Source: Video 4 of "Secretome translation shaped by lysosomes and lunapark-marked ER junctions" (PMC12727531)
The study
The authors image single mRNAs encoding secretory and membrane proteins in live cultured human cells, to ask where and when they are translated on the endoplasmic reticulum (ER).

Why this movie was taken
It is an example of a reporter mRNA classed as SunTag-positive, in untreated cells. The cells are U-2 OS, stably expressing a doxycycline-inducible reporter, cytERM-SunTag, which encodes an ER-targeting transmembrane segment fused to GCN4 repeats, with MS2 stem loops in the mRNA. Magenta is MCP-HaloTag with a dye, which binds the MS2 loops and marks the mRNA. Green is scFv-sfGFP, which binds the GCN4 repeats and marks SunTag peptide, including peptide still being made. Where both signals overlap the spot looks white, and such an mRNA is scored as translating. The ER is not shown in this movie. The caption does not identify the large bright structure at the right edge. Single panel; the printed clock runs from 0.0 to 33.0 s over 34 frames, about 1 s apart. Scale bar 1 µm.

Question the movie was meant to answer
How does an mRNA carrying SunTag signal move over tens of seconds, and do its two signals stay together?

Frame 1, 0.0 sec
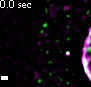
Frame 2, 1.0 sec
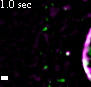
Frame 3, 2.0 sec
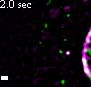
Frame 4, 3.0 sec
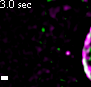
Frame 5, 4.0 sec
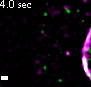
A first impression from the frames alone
Free SunTag spots seem to return to the same few places and lines, perhaps tracing the unseen ER. Seen: free scFv spots turn over within a second or two, yet new ones appear at a few repeated places. The clearest lies beside the reticular MCP patch, with a spot within about 0.5 µm in roughly a dozen frames (for example 0, 4, 12, 13, 20-24, 26, 27, 30, 32, 33 s). A second, about 1.9 µm from the mRNA, is occupied at about 2, 9, 18, 25, 27, 28 and 32 s. At 0 s five free spots and the mRNA lie almost on one line, roughly parallel to the large structure. Inference: finished membrane proteins confined to ER tubules or junctions would keep revisiting the same places, so the proteins may map the ER and show whether the mRNA sits on the same element. The notes treated each arrival separately. Counts are by eye; uneven spot density or fixed camera pattern could mimic this.

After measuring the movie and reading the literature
Free reporter-protein spots revisit the same cell places
In one movie of one cell, short-lived green spots of reporter protein, away from the mRNA, reappear at the same few places about two and a half times more often than chance. This is what finished proteins confined to an unmarked endoplasmic reticulum could do, but no ER marker was present to prove it.

Three tests that would decide this cannot be run: no ER marker in the same cell, no cytosolic SunTag protein, no raw frames. Everything below rests on one field of one cell, plus one other field for the pattern.

Most green spots in this movie carry no mRNA, and they last about a second: 15% have a spot within 0.3 µm in the next frame, against 9% at distant times. Do new ones arrive anywhere, or return to set places?

They return. Among 239 spots, close pairs at least 4 s apart number 305 against 100 expected. Lingering spots could inflate this, so I merged spots close in space and time into 117 visits: 60 close pairs remain against 23.8 expected, and 19 against 8.6 at 17 s or more. A null following the dense left margin leaves 2.1-fold, and interior spots alone give 3.6-fold. The patch-side place is occupied in 14 of 34 frames over six visits, the one 2.0 µm from the mRNA in nine. Camera pattern, repeated frames, off-cell noise and bleed-through do not explain it.

The lines hold less well. Elongated spots follow the axis of other spots on the left (90 spots) but not in the interior (39 spots, p=0.22), so the margin could be the cause. The line through the mRNA at 0 s has post-hoc chance about 1% and does not recur. Nothing shows that the mRNA shares an element with these spots.

One of three other movies repeats the finding clearly. In Video 5, same reporter, the time-averaged green draws branching, tubule-like lines in both halves (correlation 0.71, best shifted 0.25). Puromycin cells show it in one of three boxes. In Video 7 the green is continuous, so spots are not testable, but SunTag-Sec61β forms an ER-like network.

I favour finished cytERM-SunTag protein confined to ER (about 65%). Recurrence is seen; ER identity and mechanism are inferred. Some places stayed occupied for many seconds, so slow vesicles or undetected translation sites probably contribute (20% as main cause). Random points on a real ER pattern gave only 1.4-fold, which uniform diffusion does not easily reconcile with 3.1-fold, though that network was denser.

The passages and figures I opened score SunTag only at mRNAs. The review file mentions already-released SunTag polypeptides on ER. Mapping ER from single-molecule visits is established (PMC10830423; PMC9421586), and so are mature SunTag proteins as single spots (PMC4889334). What remains new is small: unmatched reporter spots recur beyond density in one unmarked movie.

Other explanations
1. A few long-lived, slowly wandering objects (vesicles, lysosomes, undetected translation sites) dropping in and out of focus or threshold. For: the 5.05 µm place is occupied nearly every second from 0 to 7 s and the 2.4 µm place from 10 to 18 s; linear tracks, probably vesicles, in Video 6; enrichment falls with lag. Against: 2.2x at 17 s or more after merging visits. About 20% as main cause; probably contributes.
2. Uneven density or the edge of the spot field. For: spots crowd at x=40-50 px, and the line effect is confined to that side. Against, for recurrence: 2.1x over a margin-following null, 3.6x in the interior. About 8% for recurrence; for the lines it remains open.
3. Camera pattern or filter ringing: spread over pixels, zero signal in many frames, no column excess, off-cell noise near 1x. About 3%.
4. Bleed-through or autofluorescence: magenta specks also recur (about 3x), but maps do not match (r=0.05). About 4%.
5. Trapping at junctions or contact sites: a variant of the favoured reading, not separable.

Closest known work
Nearest: PMC10830423 (opened by keyword): sptPALM of a minimal ER tail anchor and VAPB as probability maps on a marked ER; tail anchor shows no preferred region, VAPB gives hotspots. Same: recurrence maps of an ER membrane protein. Differs: Halo label, ER imaged together, contact sites.
PMC9421586 (opened by keyword): ER network and nodes rebuilt from single-particle trajectories. Differs: luminal probe, thousands of tracks.
PMC4889334 (opened by keyword): mature SunTag proteins as single spots around a translation site. Differs: cytosolic Kif18b, no ER map.
PMC9217131 (opened by keyword): no free-protein map found by that search.
PMC12727531: source. Wu et al. 2016 (PMID 27313041), cited by the authors, could not be opened and may describe released SunTag protein on ER.
Left as new: only that unmatched spots of a translation reporter, in one short unmarked movie, recur beyond density.

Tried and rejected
Rejected as sole causes: camera columns or hot pixels, bleed-through (r=0.05), margin density (2.1x remains), frame 1 alone (2.9x without it), double counting of lingering spots (2.5x after merging into 117 visits). Rejected as evidence for the ER reading: the line at 0 s (post-hoc, not repeated); interior spot orientation (p=0.22); patch-side strip orientation (p=0.27); puromycin movie as a replicate (1 of 3 boxes; detections sit on whole pixels, so counts under 2 px are coarse); the Video 7 simulation as a quantitative match.

